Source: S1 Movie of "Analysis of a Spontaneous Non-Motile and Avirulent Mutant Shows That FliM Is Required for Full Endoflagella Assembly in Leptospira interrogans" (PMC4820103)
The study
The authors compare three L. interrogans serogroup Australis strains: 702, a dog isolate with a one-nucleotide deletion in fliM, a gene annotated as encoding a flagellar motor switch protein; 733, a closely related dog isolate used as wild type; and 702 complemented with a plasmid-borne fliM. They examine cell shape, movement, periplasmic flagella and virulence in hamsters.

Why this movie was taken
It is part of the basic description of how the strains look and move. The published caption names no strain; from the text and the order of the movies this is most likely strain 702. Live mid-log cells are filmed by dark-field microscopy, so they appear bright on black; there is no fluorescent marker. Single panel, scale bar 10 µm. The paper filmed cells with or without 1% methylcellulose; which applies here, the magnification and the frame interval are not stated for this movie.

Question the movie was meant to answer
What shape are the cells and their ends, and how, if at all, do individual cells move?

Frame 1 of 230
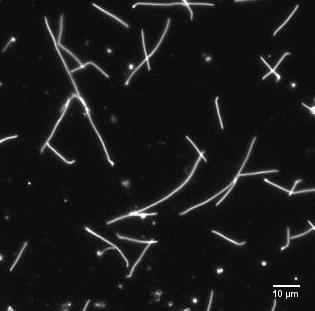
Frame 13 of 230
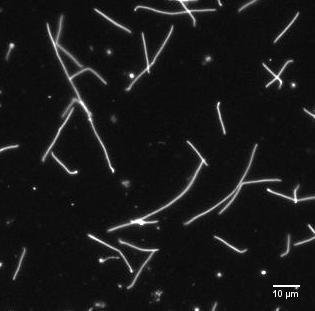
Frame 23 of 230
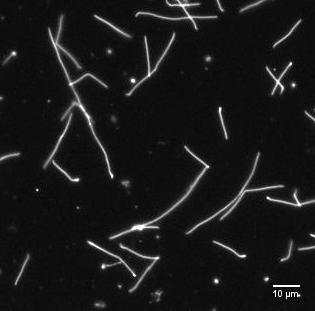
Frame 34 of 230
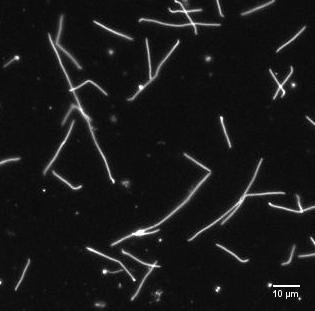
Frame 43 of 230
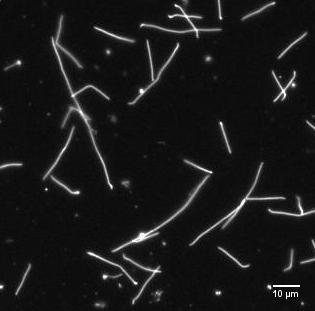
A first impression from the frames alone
Mid-body kinks and the sharpest thread bend lie about one cell length from an end, as if bodies were linked at joints. Seen: several bodies consist of two fairly straight arms meeting at a localized angle that lasts through the movie. In the tethered cell each arm is about 10-13 µm and the projected angle is about 126° at the start and 117° at the end. In the curved thread the strongest bend (clear in frames 53-96) sits very roughly 13 µm from the upper tip, and that bend sharpens and relaxes while the rest of the thread changes less. Inference: arm length close to one cell suggests pairs or chains of unseparated cells, with a softer or angled division site at each joint. This would link the kinks and the 40-60 µm threads in one explanation: delayed separation. Known: Borrelia burgdorferi lacking flagellin is rod-shaped and forms chains, so a motility-defective spirochete separating poorly is plausible. Fixed local damage to the wall, or growth of single filaments, could also explain it.

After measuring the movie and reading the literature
Some mutant Leptospira bodies kink near their midpoint
In one movie of probably the non-swimming Leptospira mutant, 5 of 8 bent long cells that were traced have their sharpest bend at the middle of the body, which fits two daughter cells that did not come apart, a separation defect the source paper already reports; whether a division wall lies at the bend was not tested.

The tests that would decide this claim could not be run. The movies carry no label for membrane, DNA or new wall, and no fair count of kinked cells across the three strains was possible. The crude automated count did not favour the mutant: 15 of 121 cell-frames, against 54 of 267 in wild type and 23 of 177 in the complemented strain, with many false hits.

Leptospires normally have hooked or spiral ends driven by two internal flagella. The strain here, very probably the fliM mutant, is mostly straight and over-long. The first reader saw bodies made of two straight arms meeting at an angle, and suggested joints one cell length from an end.

Some kinks are real. Of eight bent cells chosen by eye and traced, five have their sharpest turn within 0.05 of the midpoint. Two are off-centre, at 0.41 and 0.35, and one peaks at its hooked end. This is closer to the middle than random positions would be (p = 0.008 with all eight), but selection by eye makes that figure optimistic. Arms run from 7.7 to 14.8 µm, so the constant is the midpoint, where a rod divides, rather than one cell length.

In the three cells where the angle could be followed, it stayed within 11 to 13 degrees, while one of them turned by about 67 degrees. A fourth was too unstable to use. This argues against a soft joint. No dark gap marks the kink.

The thread claim is weaker. In frames 60 to 90 the strongest bend of one 46 µm thread lies about 12 µm from its tip, but it is shallow, is elsewhere at frame 180, and varies no more than other positions. Two other threads gave no joint pattern.

In the control frames viewed there are no threads of 40 to 60 µm, but some V-shaped bodies do occur, so the V shape is not specific to the mutant.

The source paper already reports longer cells, probable separation defects and bacteria 'often attached in chains'. Fig 1A shows similar two-armed cells. A bent mutant cell in Fig 4A has flagella only at its ends, which fits an unfinished division or a single filament at least as well as two complete daughters. Related papers opened added nothing closer.

My conclusion, for the five mid-kinked cells only: joined or incompletely divided daughters, about 65%; a single filament bent at midcell, about 25%. What is seen is the kink and its position; the division site is inferred. The main point is already in print.

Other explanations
1. One undivided filament bent at midcell by local wall growth or a wall defect, about 25%. Fits the midpoint, the fixed angle, the lack of a notch and the Fig 4A cell. Not separable here; the paper uses 'filamentous' as well as 'cell separation defects'.
2. Two cells stuck end to end by chance, about 7%. Such contacts are common in S2 and S3; against it, A keeps one smooth bend for the whole movie.
3. Random bends or damage, about 3%. The midpoint clustering speaks against it, but selection by eye weakens that, and E and J could belong here.
4. For thread F, passive bending by tether, flow or the cell lying across its tip: at least as likely as a joint.

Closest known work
Nearest: PMC4820103 (the source, opened in large part). Same strain and same delayed-separation explanation. What is left as new is only the kink position at midcell in 5 of 8 cells and a nearly constant angle in 3 of 3.
PMC5953323 (FcpB, L. biflexa; opened, passages only): straight motility-deficient mutant; mentions chains of two or more leptospires, for example dividing cells, excluded from tracking; no kink measurement in those passages.
PMC13712777 (FlhG, B. burgdorferi; opened, passages only): links flagellation to septation, with aberrant septation; different gene and genus.
PMC3757020 (fliH, B. hermsii; opened by keyword only): straight non-motile mutant; only a reference-list passage was returned.
The Borrelia fliG2, flaB, fliI and fliH chain phenotypes are known here only through the source's citation.

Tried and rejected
A first chain-fitting run returned no output; the faster one has tips that slide along bodies and onto crossing cells, so its kink-to-end distances were dropped in favour of ridge traces with hand-picked tips. Its local angles were kept for A, B, C; D was too unstable. The F trace at frame 10 jumped to another cell (77°) and was dropped. The automated census mixes touching, hooked and kinked cells, so it cannot compare strains, but as it stands it shows no mutant excess (15/121, 54/267, 23/177). Check for bias to the middle: in 13-17 µm traces of the main movie strong turns fall at 0.18-0.28. A brightness notch was sought and not found. Joint patterns in G and H: none clear. Searches for bent dividing leptospires found nothing closer.

